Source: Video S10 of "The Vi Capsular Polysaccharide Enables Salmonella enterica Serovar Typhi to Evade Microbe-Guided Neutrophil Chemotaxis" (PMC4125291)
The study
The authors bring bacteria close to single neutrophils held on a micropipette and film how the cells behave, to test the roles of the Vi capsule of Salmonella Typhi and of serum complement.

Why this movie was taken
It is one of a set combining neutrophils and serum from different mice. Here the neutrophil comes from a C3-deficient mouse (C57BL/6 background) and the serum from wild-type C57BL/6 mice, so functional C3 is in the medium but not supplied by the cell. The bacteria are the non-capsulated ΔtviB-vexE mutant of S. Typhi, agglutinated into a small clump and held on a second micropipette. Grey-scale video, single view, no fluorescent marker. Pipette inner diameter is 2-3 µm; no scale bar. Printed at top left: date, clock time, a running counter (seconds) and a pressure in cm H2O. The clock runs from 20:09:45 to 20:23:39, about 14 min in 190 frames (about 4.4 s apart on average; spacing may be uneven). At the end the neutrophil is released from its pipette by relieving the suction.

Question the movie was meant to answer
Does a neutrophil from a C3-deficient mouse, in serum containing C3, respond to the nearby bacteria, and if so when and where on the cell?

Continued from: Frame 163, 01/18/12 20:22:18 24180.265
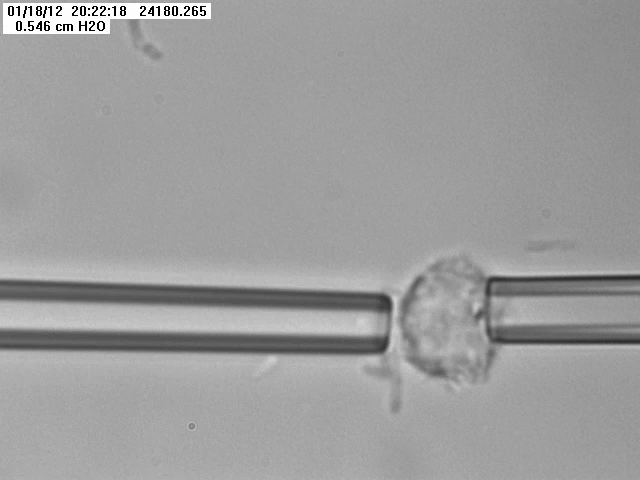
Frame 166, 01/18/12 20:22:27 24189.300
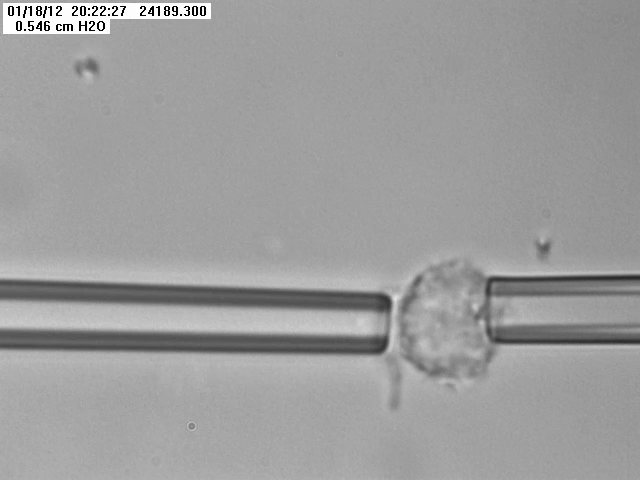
The neutrophil stays round and unpolarised over these 9 s, although the bacteria's pipette remains almost against it. Its ruffles stay short, its facing edge neither advances nor retracts, and the tiny change in the folds underneath is too small to count as a front.

This silence is not yet informative. Early in the movie, folds multiplied within about 13 s of the clump being brought closer, and in similar assays the lag before a visible pseudopod averaged about 60 s and ranged from 6 s to several minutes (PMC5445147). Desensitisation, depleted complement and simple delay therefore cannot yet be told apart. A short rod near the lower lip of the mouth and a pale one farther back disappear from view.

One rod, or short chain, keeps its place and orientation beside the lower flank, whereas loose bacteria elsewhere turn every few seconds. It must be anchored, either at the pipette mouth, pinched in the gap, or bound to the cell through C3b or iC3b. Withdrawing the pipette would tell these apart; no engulfment is visible.

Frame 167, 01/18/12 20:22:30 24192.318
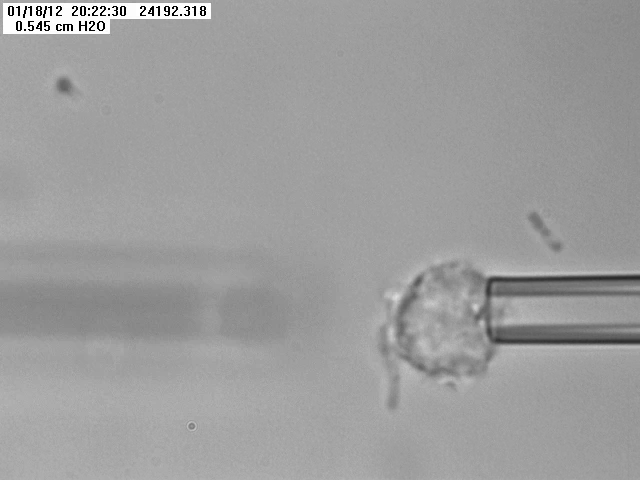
The neutrophil has probably captured the bacteria, as the withdrawal test now suggests. The operator pulls the delivery pipette back by more than a cell diameter and out of the focal plane, yet a chain of rods stays along the cell's free side. Its lower end has hardly moved, so the pipette mouth was not anchoring it and the gap was not pinching it. The chain also resisted being dragged along by the retreating pipette. C3b or iC3b from the serum, binding CR1 or CR3, could hold it, but other receptors could too. A narrow gap seems to separate much of the chain from the membrane, so any attachment is probably near its upper end. One frame cannot exclude a free chain that has yet to drift.

The facing edge bulges back slightly, supporting the earlier reading of passive flattening. No pseudopod or phagocytic cup is visible.

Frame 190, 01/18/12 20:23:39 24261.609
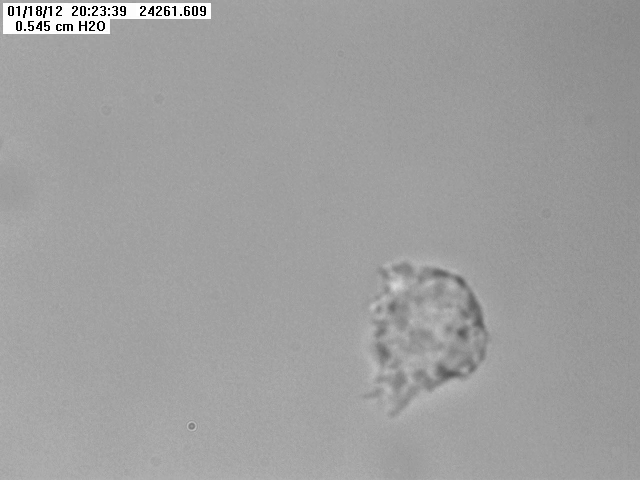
The neutrophil, now released, confirms that it captured the bacteria and appears to begin engulfing them. The holder comes away by 20:22:39, and at 20:22:42 the chain still lies along the same side of the freed cell, while a stray rod nearby turns and drifts off. By 20:22:45-20:22:48 a smooth-edged lobe is already spreading over the chain; the opposite side of the cell stays in place, so the edge has truly advanced. By 20:22:54 it covers much of the chain, leaving the lower tip exposed. The lobe becomes a broad ruffled front as the opposite side smooths. From 20:23:15 membrane seems to spread along the tip, and by 20:23:39 separate rods are no longer distinguishable within the ragged, spiky front. Overlap remains possible, and no closed phagosome is visible.

Probably receptors such as CR3, binding serum-derived iC3b, drive actin around the chain, though other receptors could contribute. The mark left at the holding site stays opposite the front, arguing against rolling. The front appears about 27-30 s after near-contact, so the earlier silence was lag rather than complete desensitisation. It begins within seconds of release, so loss of the hold could have helped. The printed pressure does not change on release, so it probably does not report the holder's suction. A response to contact does not show which serum factor is needed.

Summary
Bacteria release or generate diffusible attractants. In serum, C3 deposited on their surface is known to lead to C5a, which neutrophils sense and answer with local actin-driven protrusion. This cell began round with dispersed ruffles (20:09:45). A small tuft rose at 20:14:36, about 10 s after the loose clump had passed at a little under one cell diameter and while it was drifting away. After the held clump was brought closer (20:15:27), the tuft became a large ruffled pseudopod by 20:16:40, still without contact. When the clump was moved below (20:17:10–20:17:13), the cell withdrew its old fronts, became nearly round by 20:17:46 and built a new front below by 20:18:22. It probably touched the clump from about 20:18:43 but kept no hold. After a second reversal (20:19:08–20:19:14), it made only weak upper tufts (about 20:19:44 and 20:20:50) and was almost round by 20:21:44. Bacteria placed almost against it (20:22:18) remained alongside when their pipette withdrew (20:22:30). The cell, released by 20:22:39, spread a front over them from about 20:22:45, apparently beginning engulfment. Closed phagosomes were not visible.

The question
Yes for this cell: a C3-deficient neutrophil in C3-containing serum responds to nearby bacteria before contact. The response begins around 20:14:36, is strong at 20:16:40, and arises on the free side facing the clump. The relocated front at 20:17:58–20:18:22 is the best evidence for steering, because holding bias explains it poorly. The printed pressure cannot exclude suction effects, since it does not change when the holder lets go. The weak response at 20:19:44–20:20:56 shows that following was not unlimited.

The companion movies point to serum C3. A C3-deficient neutrophil in C3-deficient serum (Video S9) stays round, with no directed pseudopod, through about 15 min, even with bacteria touching or nearly touching it for about three minutes. A C5a-receptor-deficient neutrophil (Video S13) likewise stays round near bacteria and protrudes only after they have rested against it. A wild-type pair (Video S11) does ruffle and protrude. Formyl peptides alone therefore seem insufficient here, which agrees with human-neutrophil assays where protrusion toward bacteria required serum (PMC5445147). Together these suggest that serum C3, acting through C5a, is enough without C3 from the cell; but each condition is one cell, clump size differs, and C5a was not measured.

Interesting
1. On the first reversal the cell dismantled its old fronts and became nearly round before protruding on the new side (20:17:22–20:17:58); on the second, ruffling seemed to sweep round the free side (20:19:23–20:19:44). Competition for actin regulators, and how far the old and new cues overlap, could decide which happens. Moderately sure of the first, less of the second, where rolling is not excluded. Test: image F-actin and active Rac or PI3K products while moving the source fast or slowly.

2. The cell lost polarity while a small clump and a rod only about a fifth of a cell diameter away remained nearby (20:20:47–20:21:44), yet formed a front after near-contact. A source too small to hold C5a above threshold fits the earlier finding that single bacteria are not recognised without contact (PMC5445147); partial desensitisation is possible. The loss is clear, the cause uncertain. Test: supply fresh clumps of graded size or controlled C5a pulses, with calcium imaging.

3. A chain of rods stayed beside the cell before any visible cup formed (20:22:30), whereas stray rods that touched or overlapped its edge escaped (20:20:05–20:20:17 and 20:21:56–20:22:03). Capture may be passive and depend on contact time or number of bonds. Low to moderate confidence from so few cases. Test: vary clump size and contact time, block CR3, and label C3 fragments on the bacteria.

